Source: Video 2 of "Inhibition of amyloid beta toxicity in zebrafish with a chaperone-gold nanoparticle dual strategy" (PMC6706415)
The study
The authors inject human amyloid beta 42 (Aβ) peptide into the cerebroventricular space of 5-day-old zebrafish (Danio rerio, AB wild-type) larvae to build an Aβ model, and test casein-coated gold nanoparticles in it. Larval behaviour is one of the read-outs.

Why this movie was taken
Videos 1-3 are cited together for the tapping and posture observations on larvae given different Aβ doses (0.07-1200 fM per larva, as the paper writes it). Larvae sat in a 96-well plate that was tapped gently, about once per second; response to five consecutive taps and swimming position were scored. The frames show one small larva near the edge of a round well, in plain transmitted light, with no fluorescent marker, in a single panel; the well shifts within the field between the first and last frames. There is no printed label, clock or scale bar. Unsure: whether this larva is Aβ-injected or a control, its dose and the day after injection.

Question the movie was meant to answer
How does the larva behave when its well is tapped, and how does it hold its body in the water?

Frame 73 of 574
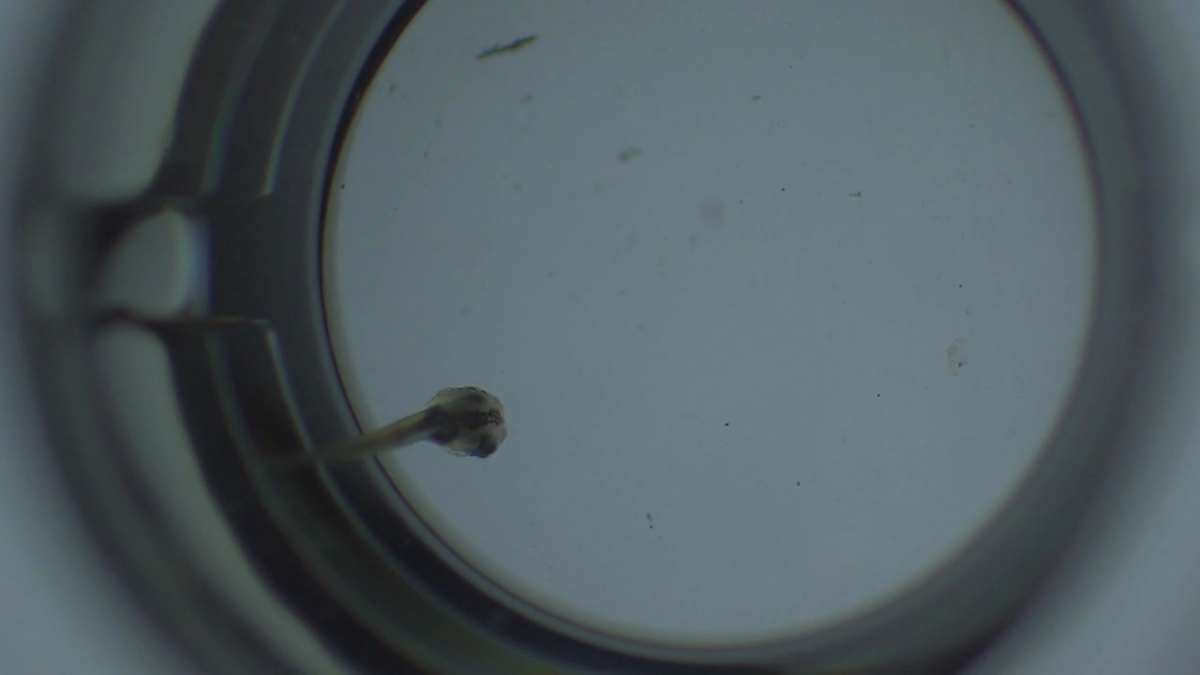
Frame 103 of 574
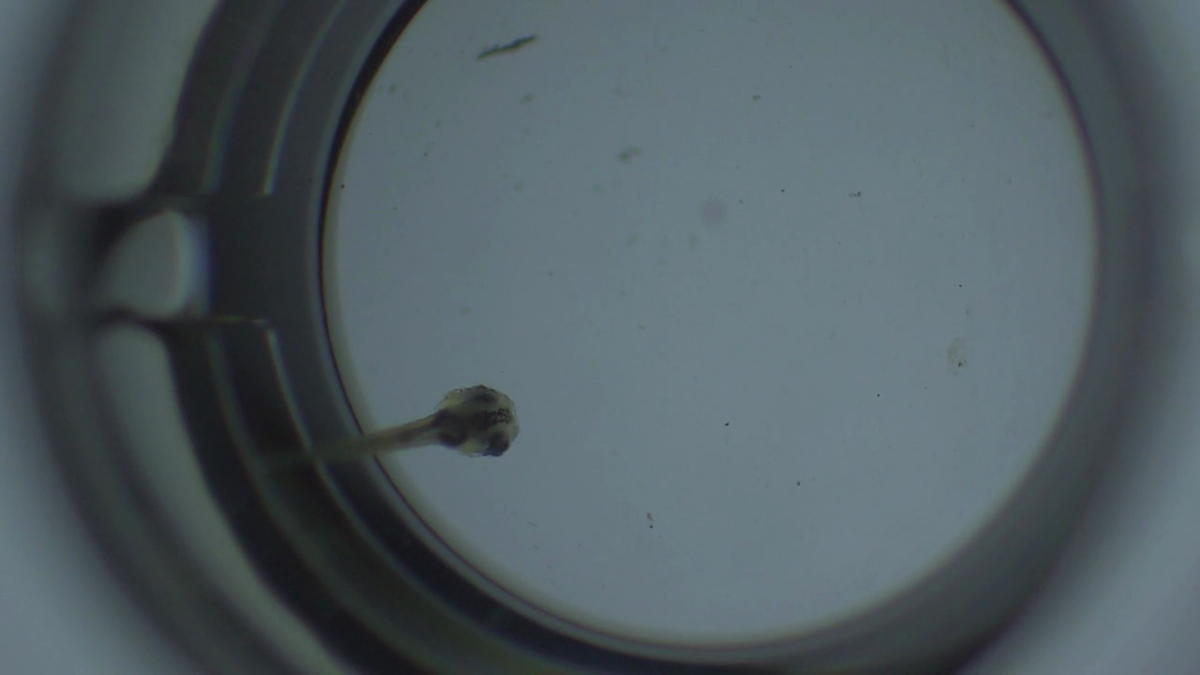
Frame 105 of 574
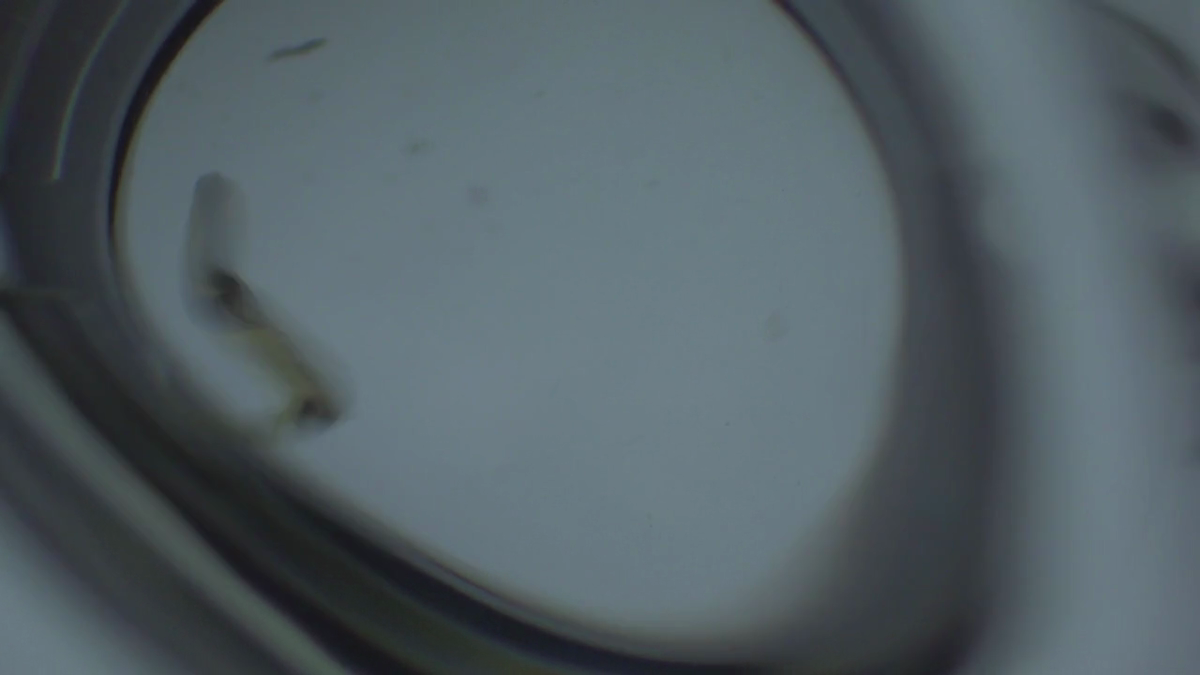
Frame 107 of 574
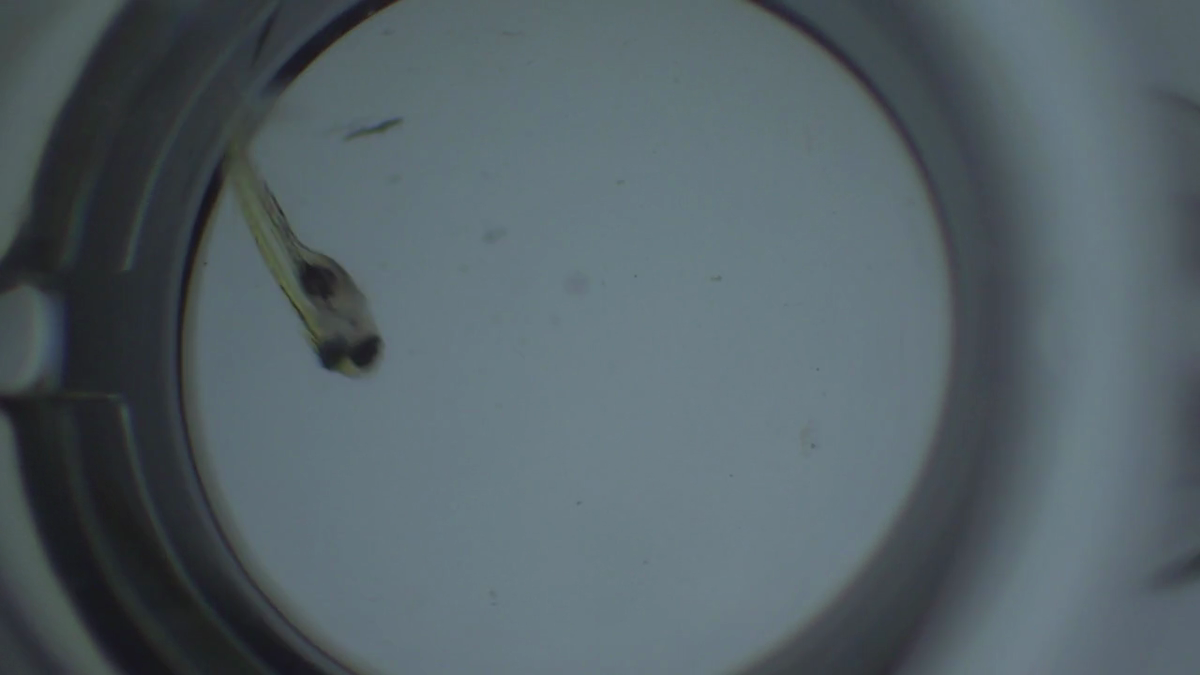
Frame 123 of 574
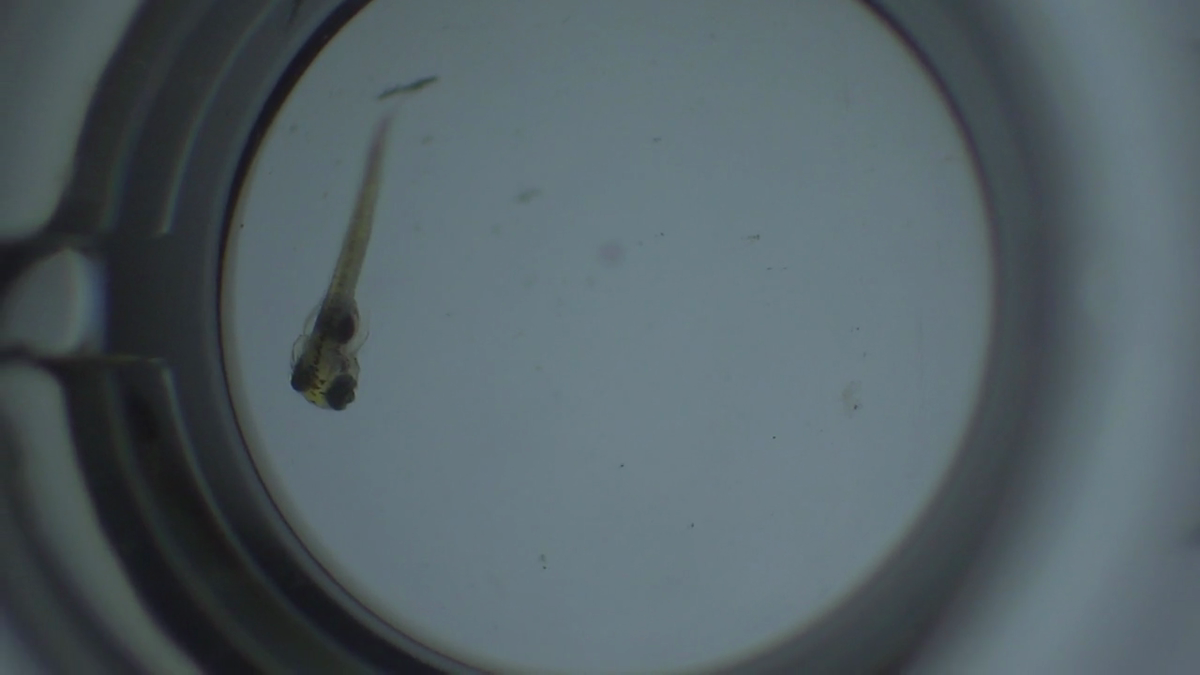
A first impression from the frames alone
Slow turning seems always to carry the nose toward the larva's own belly, whichever side is up. Seen: at frames 17-66 the larva lies on its side and its heading swings toward the belly side. At 429-491 the tail sweep again carries the head axis toward the side where the belly bulges. At 123-165 and 229-311 the small heading drifts also go toward the side on which the swim bladder shows. The first two swings run clockwise in view and the last two anticlockwise, but all are nose-down in the body's frame. Known: gravity cannot turn a side-lying body about the vertical axis. Inference: a weak torque fixed to the body (unseen pectoral-fin strokes, asymmetric fin posture or weak axial tone) may add to passive sinking of the head. A persistent body-frame nose-down rotation would also carry the larva past vertical to belly-up, which the notes leave unexplained at 331-381. Roll side is judged by eye from pigment and belly, so confidence is low to moderate.

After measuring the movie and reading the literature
Unbalanced larva tips nose-down, sometimes past vertical
One zebrafish larva that had lost its balance swung slowly toward its belly side in both of its two large slow turns, and the movie cannot tell whether weight and buoyancy, the well wall or an active movement caused this.

Does a larva that has lost its balance turn toward its own belly, and does it need a muscle or fin to do so? The first half is partly seen; the second cannot be settled here.

In this one larva, 2 of 2 large slow swings go toward the belly. After removal of plate movement, the first runs from 67 to about 12 degrees between frames 17 and 65; the second, from hand landmarks, from 49 to -7 degrees between 421 and 497. The two smaller drifts also go toward the swim-bladder side, but they come with strong shortening, so part or all of them may be the apparent turn of a rolled body pitching down. The bladder reading even has the opposite sign at frame 262. The fifth phase, 503-573, may turn away from the belly. 'Always' is too strong.

On mechanism, the decisive measurement went against my first reading. I took the halt after frame 66 as a sign of passive settling. But a body settling freely should slow as it nears rest: in all 18 model runs the end speed was 0.32-0.49 of the mean, while the larva's was 0.98. A straight line that stops fits better than an exponential approach. A steady active torque, or passive tipping stopped by the wall, would both look like that. The plate also shifted slightly beside the stop.

Weight and buoyancy are still not excluded. The first reader argued that gravity cannot turn a side-lying body about the vertical; that holds only for a horizontal body without roll coupling. In a simple model with buoyancy slightly ventral to the centre of mass, a side-lying body swings toward its belly, rolls belly-up and rests past vertical. Both large swings show the roll, and at 331-381 the tail passes over the head to the far side. The offset is assumed, and some model settings did not give continuous nose-down rotation in the body's frame.

Videos 1 and 3 show upright larvae without such tipping; they are not matched unbalanced larvae, so repetition is untested.

The source paper reports loss of balance as a tilt to the vertical and plots its frequency. Fig. 5 shows distance and trajectories only. Nose-down drift from a forward centre of mass is established, as is a gravity-buoyancy moment in roll. What is left is a single case of swinging toward the belly and past vertical, cause unknown. Filming anaesthetized larvae from above and the side, away from walls, would decide it.

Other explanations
1. Active body-fixed torque (fins, asymmetric tone), about 20%. For: near-constant turning speed in the first swing is what a steady torque gives. Against: it stops for about 34 frames, unless the wall stops it. Fins could not be tested.
2. Wall contact or pivoting as the main cause, about 20%. For: the larva is at the wall in 1-103 and 421-573; the abrupt stop fits contact, and a small plate shift is close to it. Against: 128-165 and 262-381 proceed just off the wall.
3. Projection of a rolled body pitching down. Accounts for part or all of the small drifts, which coincide with strong shortening; not a rival for a cause of the pitching itself.
4. Water flow after taps or plate shifts, about 10%. For: plate shifts at 49-53 and 66-69 fall within or beside the first swing. Against: turning was already under way over 17-48 with the plate almost static. No floating tracer was available.

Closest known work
Nearest: PMC13678715 (opened). Larvae have a centre of gravity in front of the centre of buoyancy and rotate nose-down between bouts. Same: slow nose-down drift when inactive. Left as new: swing toward the belly from side-lying, and passage past vertical, in one larva.
PMC10849565 (opened): nose-down rotation between bouts, -2.7 deg/s untreated, -6.6 deg/s after copper treatment; pitch only.
PMC10006170 (opened): gravity-buoyancy moment in roll and suggested roll instability; concerns active recovery.
PMC12021414 (opened): states gravity-induced destabilization in pitch.
PMC8996001 (opened): tricaine causes loss of righting; no direction in the passages read.
PMC4213728 (abstract opening in a check, not opened): manganese-treated larvae float on their sides.

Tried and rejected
My first reading, that the halt after frame 66 favours free passive settling, was tested and did not hold; the passive share was lowered and the verdict changed from 'not supported' to 'cannot tell'. Automatic segmentation for frames 1-103 and after 421 failed in a check and those angles were discarded. The first threshold for the repeat found nothing; the second worked, outlines checked by eye. Eye tracking in Video 1 swapped objects and was replaced by rotated-template matching with a positive control. The first model readout mixed vertical and horizontal motion and was replaced. Bladder offset was too coarse to read roll at 262-278 and 507-545.

